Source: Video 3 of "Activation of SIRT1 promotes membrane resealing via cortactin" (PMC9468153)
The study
The authors wound the plasma membrane of cultured muscle cells and isolated mouse muscle fibres with a laser, film the response, and test what the deacetylase SIRT1, its activator resveratrol and the actin-binding protein cortactin do in it.

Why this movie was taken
It belongs to a pair of movies of C2C12 myotubes (mouse muscle cell line, differentiated for about a week), one with vehicle (DMSO) and one with resveratrol. From the order in the text and figure this should be the DMSO control, but the file carries no label. Green is FM 1-43, a membrane-impermeable dye in the medium, used to follow dye entry into the cell. The red mark is the laser injury point (405 nm, 1 µm × 1 µm area, 15 pulses over about 20 s). Single confocal view, 100× objective. By the methods, images were taken every 5 s for 20 s before injury, also during the injury period, and every 5 s for 4 min after. No clock or scale bar is printed.

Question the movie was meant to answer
Does the FM 1-43 signal in a myotube change after a laser wound, and if so where, when and for how long?

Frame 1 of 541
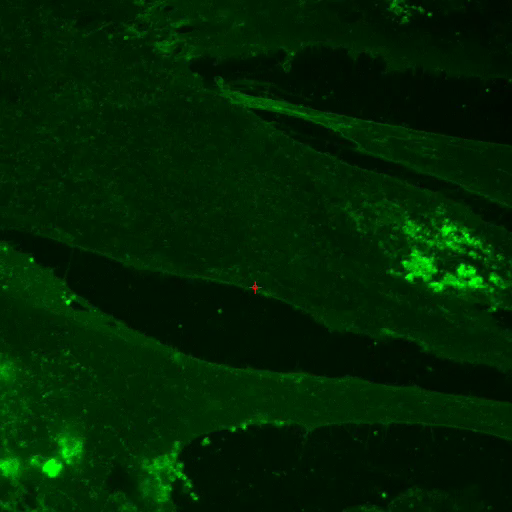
C2C12 myotubes, long multinucleated muscle cells formed by myoblast fusion, lie side by side here, with cell-free gaps between them. The plasma membrane of each keeps millimolar calcium outside and a very low calcium level inside. FM 1-43 fluoresces weakly in water and strongly once inserted in lipid; it stains the outer leaflet but cannot cross an intact bilayer. A laser hole should let it reach the abundant internal membranes, so a local rise would report entry, and a levelling off would suggest resealing. In other work, calcium rushing through such a hole recruits annexins, dysferlin-bearing membrane and cortical actin to close it; the study asks whether SIRT1 and cortactin contribute.

The target myotube appears intact: its border carries a thin line of dye, its interior is dim and fairly even, and no focal accumulation marks the aim point on its free edge. This is probably the pre-injury baseline. The faint interior signal may come from surface membrane above or below the focal plane, or from some endocytosed dye. Bright clumps deeper in this myotube and around its neighbour already exist, so they are not a response to this wound; they may be endocytic compartments, membrane-rich debris or damaged cells. Across the gap, the neighbouring myotube offers an unwounded comparison.

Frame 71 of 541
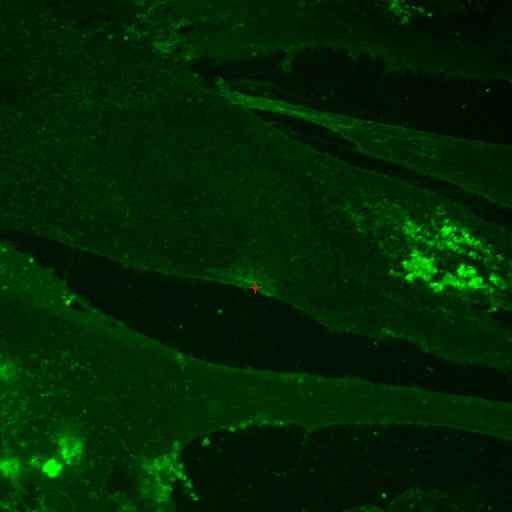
The membrane of the target myotube has now been breached, and FM 1-43 is entering. The myotube holds its even, dim baseline for about the first 20 s, which supports the earlier reading that it was intact. A small focal rise then appears at the aim point, at about 25 s on the methods' timing and so probably while laser pulses are still arriving. By the current frame a streaky fan of signal spreads inward and along the cortex, far wider than the 1 µm target. That spread is probably dye passing through the hole and lighting up successive internal membranes, such as sarcoplasmic reticulum and mitochondria; binding to them would slow its advance and keep it local. Local exocytosis or membrane gathering at the wound could add signal, and dye alone cannot separate these.

Two tiny dye-labelled specks also appear in the medium just off the wounded edge, where none were before. They are probably scraps of membrane or vesicles thrown out by the injury, though drifting debris is possible. The edge shows at most a tiny notch, and the neighbour across the gap and the older bright clumps are unchanged, so the response belongs to this wound. Calcium is presumably entering too, but is not imaged. Nothing yet shows resealing.

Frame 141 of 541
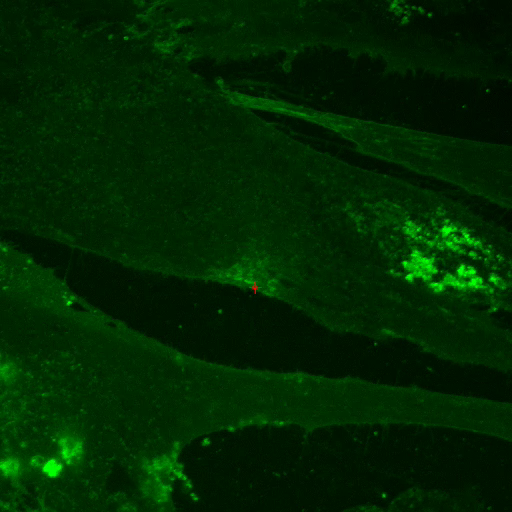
The wounded myotube keeps accumulating FM 1-43, but the process now differs with depth. Membranes next to the breach brighten quickly and level off around the middle of the interval, while the labelled zone goes on spreading inward to the end, roughly doubling its reach. Local levelling therefore probably reflects nearby membranes filling with dye, or a narrowing hole, while dye continues to reach fresh membranes deeper in. Its advance is slowing, but resealing is not yet established.

The earlier streaky fan has become a patchy, mesh-like cap beneath the cortex, with small rounded outlines beside the aim point. Dye has probably partitioned into individual internal membranes; the rounded outlines could be swollen organelles or vesicles gathering and fusing. In C2C12 myoblasts, vesicles aggregate under a laser wound and fuse into a patch (PMC6594621), but neither calcium nor fusion is visible here.

The myotube's edge largely holds its position and the dye has not flooded its interior, so damage remains local. The specks outside the wound stay close by. The neighbour across the gap shows no comparable rise.

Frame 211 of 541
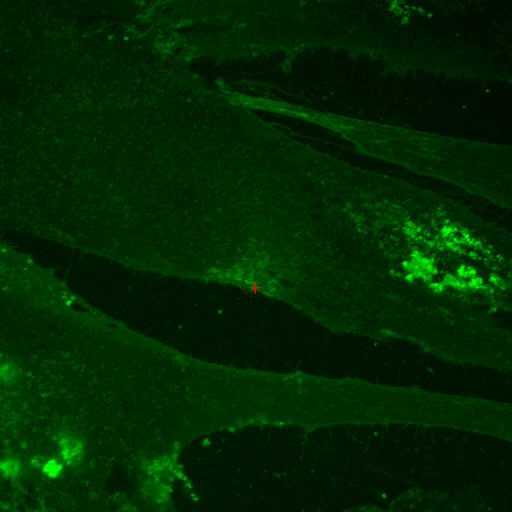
The wounded myotube holds a steady level of FM 1-43 beside the breach, yet dye is still reaching membranes farther in. The dense cap beneath the cortex keeps its brightness, while the fainter zone beyond it strengthens and its front moves inward by about a quarter, more slowly than before. The cap loses little as the deeper zone gains, so simple transfer of bound dye from the cap does not account for the rise. Either a small hole is still admitting dye, or unbound, dim dye already inside is diffusing and binding to fresh membranes. Net entry is therefore falling, as expected while a hole narrows, but this interval does not show that it has closed. The older clumps and the neighbouring myotube nearly hold their brightness, so bleaching is not hiding much.

An already labelled patch along the cortex beside the wound gains dye, and the rounded outline beside the aim point persists. The small dye-poor space next to that outline was faintly present before injury and stands out now because the membranes around it are labelled; it is probably a pre-existing organelle or other structure that excludes dye. The myotube's edge remains in place, with a tiny, faint nub beginning to show at the wound.

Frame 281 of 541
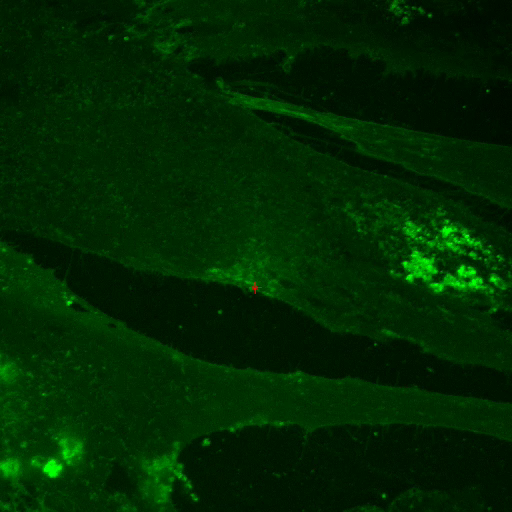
The wounded myotube is approaching a plateau. The dense FM 1-43 cap beneath the breached cortex neither brightens nor fades overall, and the dim zone beyond it still gains a little, but its front now creeps inward by less than a tenth. With dye still in the medium and little-labelled cytoplasm ahead, a wide-open hole should keep feeding that front, so this slowing makes large-scale resealing increasingly likely. In other muscle cells a levelling of FM1-43 entry is taken as the sign of successful repair (PMC7432481), although a small leak could go unnoticed.

The mesh within the cap keeps its pattern, with the rounded outlines and dye-poor spaces beside the aim point still recognisable, so the labelled membranes are neither dispersing nor visibly being cleared. Two places do gain dye: the elongated patch along the cortex and a small focus right at the aim point. Beside that focus a faint nub now projects slightly into the gap. Membrane may be gathering at the wound, as a small bleb, ruffle or the start of a repair cap, but dye alone cannot identify it. The myotube shows no general retraction or flooding, and its neighbour shows no comparable rise.

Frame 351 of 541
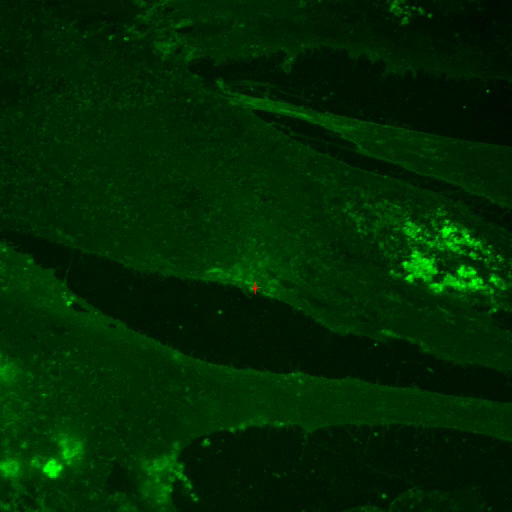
The wounded myotube is now changing mainly at its edge. The faint nub beside the aim point lengthens into a small, dye-labelled protrusion and reaches the nearer of the specks lying outside, while the focus at the aim point stays bright. No comparable protrusion forms elsewhere on this edge, where only fine spikes are seen, so it is probably a response to the wound. In human myotubes, sarcolemma extensions and packed vesicles form a plug that protrudes from the laser wound (PMC7409186). This protrusion could be similar material or a bleb or ruffle, and a slow focus change may have helped bring it into view.

Deeper in, the FM 1-43 cap keeps its brightness and its front has almost stopped, with only a marginal gain in the dim zone beyond. Net entry is therefore very small, which extends the case for a largely resealed membrane. The elongated patch along the cortex gains slightly more dye, while the rest of the coarse mesh keeps its place, as expected of larger, damaged or tethered membranes.

In the unwounded neighbour, fine puncta change and blur while the outline stays fixed. Gradual focus drift could do this, so it cannot be read as vesicle traffic.

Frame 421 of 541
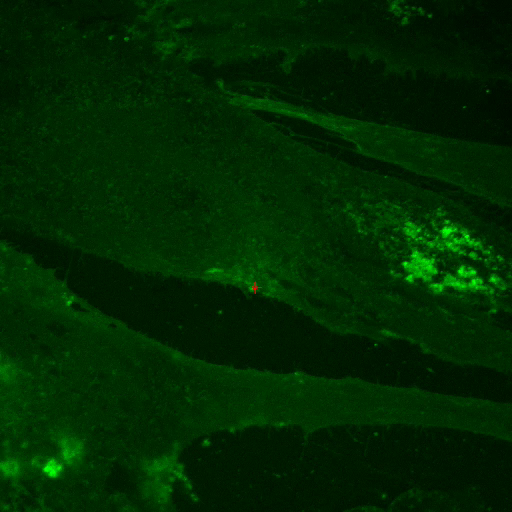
The wounded myotube still shows no renewed spread of FM 1-43 into the cytoplasm, which fits a membrane that stays largely resealed. At the wound itself, the focus at the aim point remains bright and even gains slightly while the rest of the cap dims, and the protrusion beside it persists, lengthening only a little. Membrane is probably retained or still gathering at the breach. That would suit a repair patch, but the dye does not show what the material is.

The cap's inner mesh looks fainter, while the elongated labelled patch along the cortex beside the wound stays distinct, possibly a larger or flatter membrane compartment that holds its dye.

The fading is unlikely to be wound-specific clearance. The older bright clumps dim too, fine puncta thin out in the unwounded neighbour, and small dye-poor areas gradually appear there. Such a shared change is better explained by slow focus drift, perhaps with some bleaching. Both myotubes otherwise keep their outlines, with no sign of retraction.

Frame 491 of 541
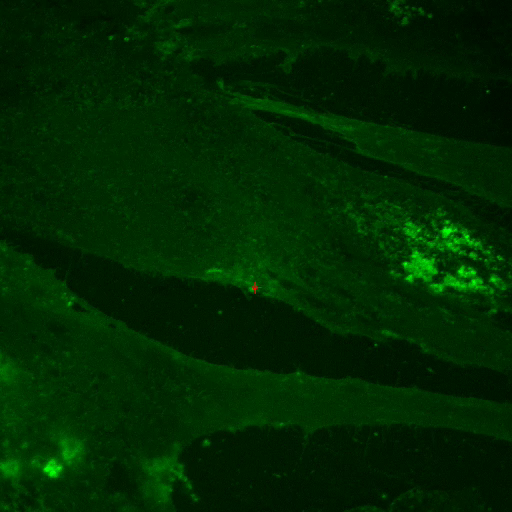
The wounded myotube has settled: the FM 1-43 cap neither advances into the cytoplasm nor loses much more signal, and the shared dimming has largely stopped here and in the older clumps. With dye still outside, this late stability continues to favour a largely resealed membrane, although the dye cannot show what closed it or exclude a very slow leak.

The small focus at the aim point stays bright and the protrusion beside it keeps nearly the same length, so the altered wound edge is lasting rather than a brief bleb that retracts. The labelled membranes remain beneath the wounded cortex, including the elongated compartment, so the myotube has not visibly cleared or dispersed them.

The unwounded neighbour changes only in fine texture and its dye-poor areas vary in clarity, which argues against progressive vacuole formation there and fits small focus changes better. Both cell outlines are otherwise stable, so the mark of injury is local dye retention with a small change in the wound edge, and no spreading damage or retraction.

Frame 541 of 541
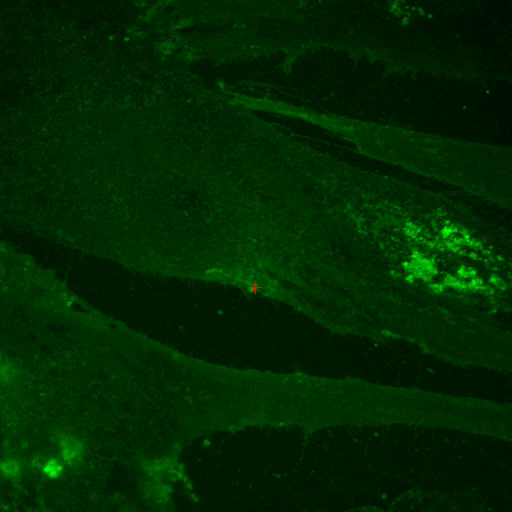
The wounded myotube ends the movie without clear further FM 1-43 entry: the cap beneath the breached cortex stays in place, slightly fainter, and its dim front barely moves. The elongated compartment beside the wound dims and becomes more diffuse. It may be flattening or losing membrane, but the neighbour's fine texture also varies, so a small focus shift could explain it equally well. The bright focus at the aim point and the small protrusion beside it are still present.

Over the whole movie, dye entered at the breach and filled the nearby membranes within roughly half a minute. It spread more slowly to deeper membranes for about another minute and a half, then nearly stopped, whereas the unwounded neighbour showed no such rise. The myotube probably resealed progressively over about the first two minutes, keeping the damage local and its overall shape intact, while the dye that had entered stayed bound to internal membranes. The material at the wound edge may belong to a repair patch, but its identity and the machinery that closed the hole are not visible, and one cell cannot show whether SIRT1 or cortactin took part.

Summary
C2C12 myotubes rely on an intact plasma membrane to keep out calcium and FM 1-43, which fluoresces strongly only when inserted in lipid. The movie has no clock, but it holds 55 distinct images, each repeated for ten frames; at the 5 s of the methods it spans about 270 s. The target myotube starts dim and even. Dye first appears at the aim point at frame 51 (about 25 s, probably during the laser pulses) and fans inward and along the cortex, probably by binding successive internal membranes. Membranes beside the breach fill by about frames 101–121 (50–60 s), forming a mesh-like cap. The dim zone beyond keeps spreading at a falling rate until about frames 281–321 (140–160 s), then almost stops. From about frame 161 a faint nub forms at the wound edge, growing into a small lasting protrusion beside a bright focus at the aim point. After frame 351 the cap fades along with older clumps, which suggests focus drift or bleaching. The myotube largely keeps its shape and does not flood. In other muscle cells, vesicle fusion (PMC6594621) and annexin-rich, protruding plugs (PMC7409186) close such holes; those molecules are not imaged here. Progressive resealing is the likeliest explanation for the slowing.

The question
Yes: FM 1-43 signal rises in the wounded myotube. The rise is strongest in a cap beneath the cortex, wider than the laser target, with a dimmer zone deeper in, and the unwounded neighbour shows no comparable rise. It begins between frames 41 and 51, is steepest until about frame 101, and levels near the breach soon after. Deeper signal grows until about frames 281–321, so net accumulation lasts roughly two minutes on the assumed timing, though late growth may partly be dye already inside reaching new membranes. The retained signal persists to frame 541, slightly dimmer. The movie answers where and when clearly; how long the hole stayed open is less certain. It supports resealing indirectly, and one cell from an unlabelled file cannot test resveratrol, SIRT1 or cortactin.

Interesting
1. The cap is lopsided, reaching about one and a half times farther along the cortex on one side of the aim point (frames 141–351). Internal membranes or cytoskeleton may guide dye spread, or the breach may be off-centre. The asymmetry is clear, its cause uncertain. Labelling sarcoplasmic reticulum, mitochondria and actin before wounding repeated sites would test this.

2. Two tiny specks appear outside the wound at frames 61–71, and a protrusion later grows from the wound edge towards the nearer one (frames 161–391) and remains. They may be shed membrane and a repair plug, or debris and an ordinary ruffle. I am confident that the material appears, less so of its nature, as slow focus drift may help reveal it. Annexin A6 and actin markers with z-stacks, with and without calcium, would separate these.

3. An elongated labelled compartment stands out along the wounded cortex, gaining dye from about frame 91 to frame 361 and growing diffuse by frame 541. A faint labelled patch lay there before wounding, so it is probably an existing compartment that took up dye, perhaps enlarged by fusion; confidence in fusion is low. Volumetric imaging with dysferlin or lysosome and endosome markers would test this.

